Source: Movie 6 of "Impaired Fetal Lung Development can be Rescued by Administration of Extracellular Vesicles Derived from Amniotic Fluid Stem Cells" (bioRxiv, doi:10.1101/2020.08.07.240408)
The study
The authors test whether extracellular vesicles (EVs) from amniotic fluid stem cells (AFSCs) affect underdeveloped fetal lungs, using rat lung explants, rat and human lung epithelial cells, and fetal rabbits. EVs from bone marrow mesenchymal stromal cells (MSCs) are tested as another EV source.

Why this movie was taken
It is the MSC-EV counterpart of similar movies made with AFSC-EVs. Live primary lung epithelial cells (isolated from fetal rats at embryonic day 14.5) are filmed with small MSC-EVs whose RNA cargo is fluorescently labelled (Exo-Glow). Red: labelled EV RNA. Blue: nuclei (DAPI in the matching figures). The grey background is probably transmitted light; cell borders are hard to see. Single panel. Whether these cells came from nitrofen-exposed (hypoplastic) or control lungs is not stated. Frame interval, total duration and the moment of EV addition are not given; no clock is printed, and a small scale bar at lower left has no readable length.

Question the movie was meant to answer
Where is the labelled RNA cargo of MSC small EVs relative to the lung epithelial cells, and does this change over time?

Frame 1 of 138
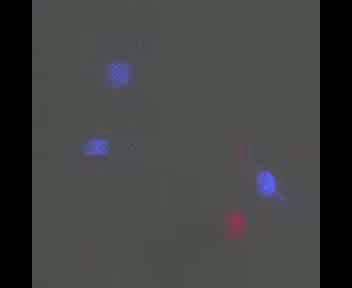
The cells here are fetal rat lung epithelial cells from embryonic day 14.5, when this epithelium is normally branching into airways, and they are being offered small EVs from MSCs. In other cell types, small EVs bind surface proteoglycans and integrins, are endocytosed, and travel in endosomes toward the nucleus. Many end in lysosomes, and only a small share of their RNA is thought to reach the cytosol, where microRNAs could silence target transcripts. The experiment asks how far along this route the MSC-EV RNA gets.

At the start, three nuclei mark three probable cells, and the labelled RNA is unevenly shared among them. One strong RNA focus sits just over a nuclear length from the brightest, oval nucleus, with two much fainter patches on its other side; the other two nuclei have no clear RNA signal beside them. The main focus is nearly as large as a nucleus, whereas a small EV is roughly 100 nm across, so it is probably many vesicles clustered together or pooled in endosomes, although a dye aggregate is possible. No RNA signal clearly overlaps a nucleus. Because cell borders cannot be seen, the focus could be in the cytoplasm, on the cell surface or still outside, and this frame alone does not show uptake.

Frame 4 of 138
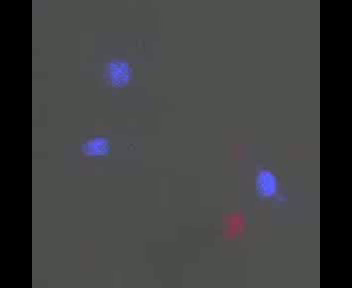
Over these first few frames the MSC-EV RNA stays essentially where it was, with no sign yet of transport toward a nucleus. The main RNA focus keeps its size and its distance of just over a nuclear length from the oval nucleus. Its brightest part shifts only slightly, and not toward that nucleus, which is too little to count as directed movement. Cargo held in a large endosomal cluster, stuck to the cell surface or resting on the dish could all behave this way, so staying put does not yet separate uptake from attachment. The two faint patches on the nucleus's other side also persist, and a barely detectable trace beside one of the other nuclei is too weak to call cargo.

All three nuclei hold their positions, so the cells are not visibly migrating. Their DNA signal brightens and sharpens together, which more likely reflects focus or video compression than a change in chromatin.

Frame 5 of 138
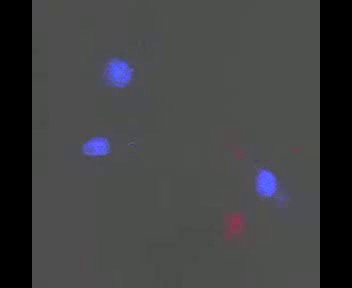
The MSC-EV RNA has not visibly moved toward or into any cell nucleus over this single frame step. The main focus stays just over a nuclear length from the oval nucleus, and the two faint patches on that nucleus's other side remain in place. Their persistence makes them more likely to be real small deposits of labelled RNA than noise, but not necessarily internalised ones. The trace near one of the other nuclei has faded, which supports leaving it out as cargo.

A weak DNA-dye signal beside the oval nucleus, already faintly present in the previous frame, is now clearer. It could be a small nuclear fragment, DNA debris on the cell or out-of-focus material, and it carries no clear RNA signal. All three nuclei stay in place, and their fuller, sharper outlines again fit image quality better than nuclear swelling.

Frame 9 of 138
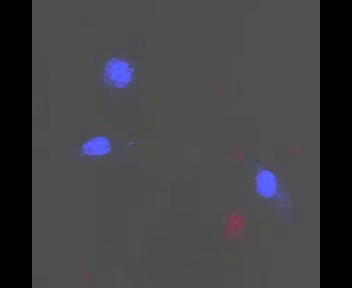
The MSC-EV RNA still shows no transport toward a nucleus: the main focus stays put and becomes only slightly patchier, too little to call dispersal. The two small deposits on the other side of the oval nucleus also persist. A very faint RNA trace near the edge of the field has been building over the last few frames, and another appears only now. Both lie far from any nucleus, so they could be vesicles settling on the dish or drifting into focus, and neither shows uptake.

The weak DNA-dye signal beside the oval nucleus now spreads into a tapering haze, with a smaller extension at the nucleus's opposite end. This corrects my earlier suggestion of a fragment or debris: it is more probably dye in the cytoplasm of an elongated cell, perhaps bound to RNA or mitochondrial DNA. The main RNA focus lies outside this haze, but the haze may mark only part of the cell, so the focus could still be in a thin, unstained region. The nuclei hold position.

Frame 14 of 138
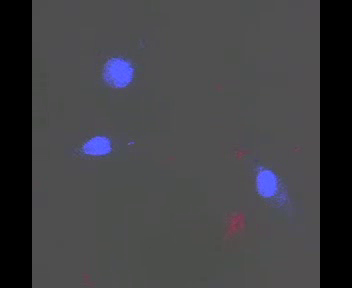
The MSC-EV RNA remains in separate deposits outside the nuclei, with no net transport toward any of them. The main focus holds its position but looks grainier and slightly drawn out at the end away from the oval nucleus. That could be vesicles or endosomes rearranging within a cluster, although sharper focus would look similar. The nearer small deposit on that nucleus's other side looks broader, but its centre has not advanced.

The two faint traces far from nuclei persist, so they are more likely real RNA deposits than noise, still without evidence of uptake. Another trace between cells appears only now and needs to persist before it counts.

A weak DNA-dye haze, already hinted at earlier, is now clearer at one end of the second elongated nucleus, perhaps showing some of that cell's cytoplasm. A compact DNA-dye speck beyond its other end stays put and may be debris or a DNA fragment. The nuclei do not move.

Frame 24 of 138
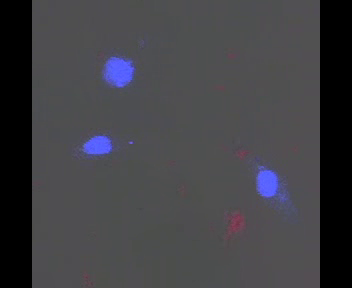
The MSC-EV RNA is still in separate deposits outside the nuclei, but a few more faint ones can now be seen, consistent with more vesicles settling or coming into focus. One weak trace lies just outside the round nucleus and has persisted over several frames. It is the first lasting RNA signal near that cell, probably within or on it, though vesicles on the dish beside it would look the same. The trace between cells has also persisted, so it now counts as a probable deposit. Two others, far from nuclei, appear abruptly only now and remain provisional.

The main focus stays put, arguing against net transport so far. The DNA-dye haze of the oval-nucleus cell now reaches almost to the nearer small RNA deposit. If the haze marks cytoplasm, that deposit sits at the cell's tip and is a better candidate for cell-associated cargo than the larger focus, but surface attachment and uptake remain indistinguishable. The nuclei do not move.

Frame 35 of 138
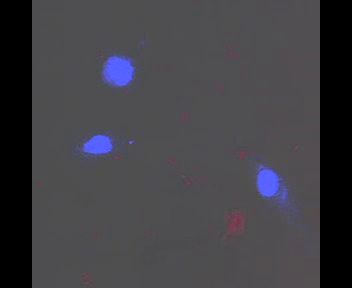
More MSC-EV RNA is now visible between and beside the cells, and all three have some nearby. A small RNA deposit emerges just outside the second elongated nucleus about halfway through this interval, roughly a quarter of a nuclear length from its edge, and persists, as does the older trace beside the round nucleus. At this distance both could be in perinuclear endosomes, but also on the membrane or dish.

A new deposit has also built up and lasted in the space between cells, where an older one has strengthened. Gradual, scattered appearance away from nuclei fits EV clusters settling or coming into focus better than export from one source. Another deposit between cells shifted early on by about a third of a nuclear length and then stayed put; that is a hop or a replacement, not sustained transport.

The main focus has a fainter drawn-out end but has not approached the oval nucleus, and no RNA clearly enters any nucleus. The nuclei remain in place.

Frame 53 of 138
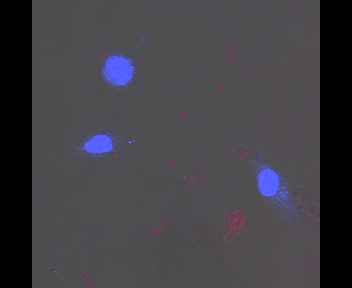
More MSC-EV RNA is becoming associated with, or settling beside, the oval-nucleus cell. A faint, elongated RNA band appears early in this interval along the outer flank of its cytoplasmic haze, about a nuclear length from the nucleus, and persists. With the older deposit at the haze's other tip, this cell now has RNA near both ends. The band is much weaker than the discrete deposits, so it is the less certain of the two. Vesicles held on the membrane or in peripheral endosomes could explain it, but so could vesicles on the dish or an unseen neighbour. Its quick appearance, with no visible path from the main focus, fits settling or a focus change better than transport between them.

Between the cells, a previously very faint trace strengthens, persists and gains a small partner, while the farther small deposit near the oval nucleus fades, so local RNA signal is both gained and lost. Loss could reflect detachment, defocus or bleaching. The main focus stays put. The deposit beside the second elongated nucleus comes only a few hundredths of a nuclear length closer, too little on its own to show perinuclear delivery.

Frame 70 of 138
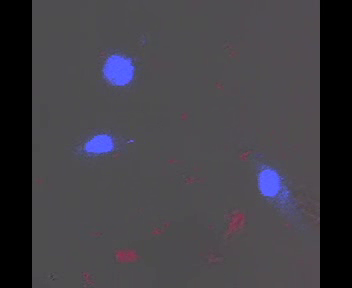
More MSC-EV RNA reaches the space between the cells, and its abrupt arrival suggests that some comes as large clusters from the medium. A patch of labelled RNA nearly as large as a nucleus appears only at the end of this interval, about four nuclear lengths from the second elongated nucleus. No weaker precursor or approach path precedes it, so gradual build-up in endosomes is unlikely; a floating aggregate of vesicles or free dye is more probable. Its flat, blurred shape could mean it is still moving during the scan, and whether it stays remains to be seen.

A fainter, elongated deposit appears earlier, beyond the main focus and away from the oval nucleus, and persists while becoming more diffuse. A weak RNA trace beside that cell's cytoplasmic haze is new and provisional. The main focus stays in place, its drawn-out end slightly clearer, which fits fluctuation in focus or signal. The nuclei hold position, and no RNA clearly enters one.

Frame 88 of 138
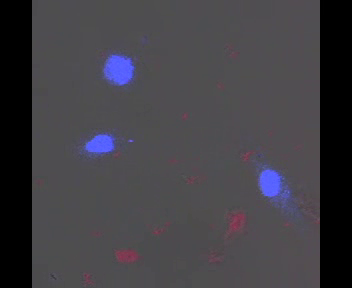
The MSC-EV RNA has mostly settled into fixed deposits, but two small ones beside cells do not stay fixed. The nucleus-sized patch that arrived abruptly between the cells keeps its place and flattened shape throughout. That corrects my suggestion that it might still be moving: it is more probably a clump of vesicles or dye now stuck to the dish or to an unseen cell surface.

The RNA deposit at the tip of the oval-nucleus cell's haze has crept the same way as that nucleus since the early frames, by about a quarter of a nuclear length. The deposit beside the second elongated nucleus is now about a tenth of a nuclear length nearer to it than when it was first seen, a slow drift spread over this and earlier intervals. RNA in between keeps its place, so the whole field has not simply shifted. Both movements fit RNA carried on or in a cell, by slow membrane or endosome movement or by the nucleus moving, but neither shows internalisation.

The trace beside the oval-nucleus cell's haze persists, so it now counts as a probable deposit, and the band along that flank remains. Two very faint traces beyond the oval nucleus are provisional. The main focus stays put, and no RNA clearly enters a nucleus.

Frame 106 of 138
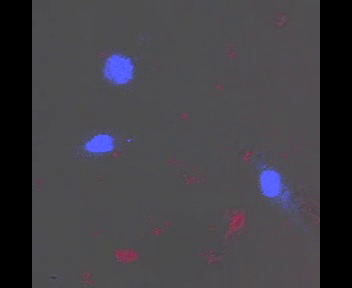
MSC-EV RNA is still arriving as isolated clusters, while deposits already in place stay where they are. A new patch of RNA appears late in this interval, about five or more nuclear lengths from any marked nucleus, and strengthens by the current frame. Like the larger patch before it, it has no visible approach path, which fits a clump settling from the medium or coming into focus better than release from one of these cells. A much fainter trace about one nuclear length from the second elongated nucleus is new and provisional.

The RNA beside the round nucleus is a little clearer but no closer, so nearby cargo is being retained without visible inward transport. Along the oval-nucleus cell's flank, the band looks more diffuse and the small deposit beside the haze nearly fades in the current frame; its DNA-dye haze also looks thinner, so a focus change is likelier than RNA loss or degradation. The nuclei remain in place and clear of RNA, and uptake is still unproven.

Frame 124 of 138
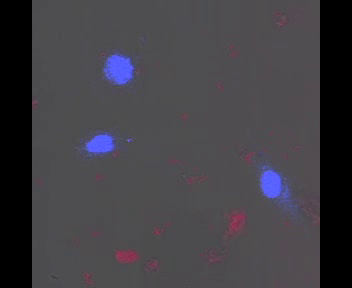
MSC-EV RNA keeps arriving in scattered clusters, and another small deposit now lies very close to a nucleus. Midway through this interval, a faint RNA trace appears just outside the round nucleus, on the side opposite the older trace, and it persists although it stays weak. This places it where perinuclear endosomes could lie, but it appears abruptly, with no visible inward path. Vesicles landing on the cell above or beside the nucleus, or cargo coming into focus, are as likely as endosomal transport. The older deposit beside the second elongated nucleus lies about as close to its nucleus, but it got there differently, by a slow narrowing of the gap that continues here.

Two other deposits appear and last: one at the edge of the field, then a patch about one nuclear length from the large clump. The clump does not visibly shrink, so separate settling is likelier than shedding. The distant patch from the last interval persists, as does the trace about one nuclear length from the second elongated nucleus, now clearer; both count as probable deposits.

The main focus holds position, and no RNA clearly enters a nucleus.

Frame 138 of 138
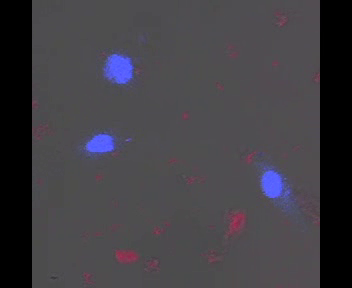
MSC-EV RNA is still accumulating between and beside the cells at the end of the movie, without visible transport into a nucleus. A loose, grainy patch builds up over several steps, roughly one and a half nuclear lengths from the second elongated nucleus. Unlike the large clump, it strengthens gradually, which fits vesicles collecting on the dish or an unseen cell surface, or a cluster sinking into focus. Two smaller deposits far from nuclei build up at the same moment, so a shared batch of settling vesicles or a focus shift is likely.

The two traces flanking the round nucleus remain, one slightly clearer. The deposit beside the second elongated nucleus dims slightly but now nearly touches it, and a DNA-dye speck on another side of that nucleus has also come closer, so the cell may be shortening or its nucleus shifting. The oval-nucleus cell's haze nearly meets the RNA deposit at its tip. Since early in the movie that deposit has moved over a third of a nuclear length, the same way as its nucleus, so it is the best candidate for cell-associated cargo.

Overall, RNA deposits became more numerous, but most stayed where they appeared and the main focus never approached its nearest nucleus. Slow or limited uptake remains possible; without cell borders or endosomal markers, this movie cannot separate it from attachment.

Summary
Small EVs usually deliver cargo by binding the cell surface, entering endosomes and, for a limited share, escaping into the cytosol; one assay found about 1% of added EVs taken up in an hour, with about a third of those releasing protein cargo into the cytosol [PMC7994380]. This movie shows MSC-EV RNA accumulating around fetal lung epithelial cells, but not that delivery sequence. Times are frame numbers only.

At frame 1, one large RNA focus and two faint patches lie near the oval nucleus. By frame 35, small deposits are scattered between cells and all three nuclei have some nearby. A nucleus-sized clump appears in a single step at frame 68, and further patches arrive through frame 138, probably as clusters settling or coming into focus. Most then stay fixed.

Two small deposits do not. Between frames 9 and 138 the oval nucleus shifts by about a fifth of its length, and the deposit at its cell's tip moves the same way by over a third. The deposit beside the second elongated nucleus draws about a sixth of a nuclear length nearer after it appears near frame 30, partly because the nucleus moves too. The main focus and most other deposits barely move.

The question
The movie answers this partly. Labelled MSC-EV RNA lies outside the nuclei, in deposits between and beside the cells (frames 35, 88, 138). Over time the deposits become more numerous, but the main focus never approaches the oval nucleus and no RNA clearly enters or overlies any nucleus. In the paper's AFSC small-EV movie, by contrast, some labelled RNA overlies or touches nuclei from the early frames onward. That is one field each, with overlap possibly above the nucleus, so it is a lead and not a comparison of uptake.

The tip deposit is the best evidence for cell association, with the deposit beside the second elongated nucleus next (frames 35, 88, 138). Each could be on the surface or inside. Traces beside the round nucleus remain ambiguous. Without visible borders, uptake is neither shown nor excluded.

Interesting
1. Two small deposits move with or toward nuclei while most stay fixed. They may be membrane-bound or endosomal cargo carried by the cell. I am moderately confident of cell association, but not of internalisation. Track them against fixed deposits with a membrane dye, z-stacks and a surface-quenching or acid-wash step.

2. Some RNA signal arrives abruptly in patches far larger than a vesicle, notably at frame 68. Large clumps also appear in the AFSC-EV movies, where one in the medium/large-EV field glides steadily, so clumping is not special to MSC-EVs. It could be EV aggregation or dye precipitate, either of which would alter the dose each cell receives. I am confident of the arrival, not the cause. Test dye-only and EV-free controls, particle sizing before addition, and an EV membrane co-label.

3. The DNA-dye haze is clearest in the elongated oval-nucleus cell, but several cells in the AFSC-EV movies have a similar haze, so it probably reflects dye in the cytoplasm more than an unusual cell. Dye bound to mitochondrial DNA or RNA, or greater permeability, could explain it. Confidence is low. Mitochondrial and viability dyes would tell these apart, and would show whether EV binding varies with cell state.

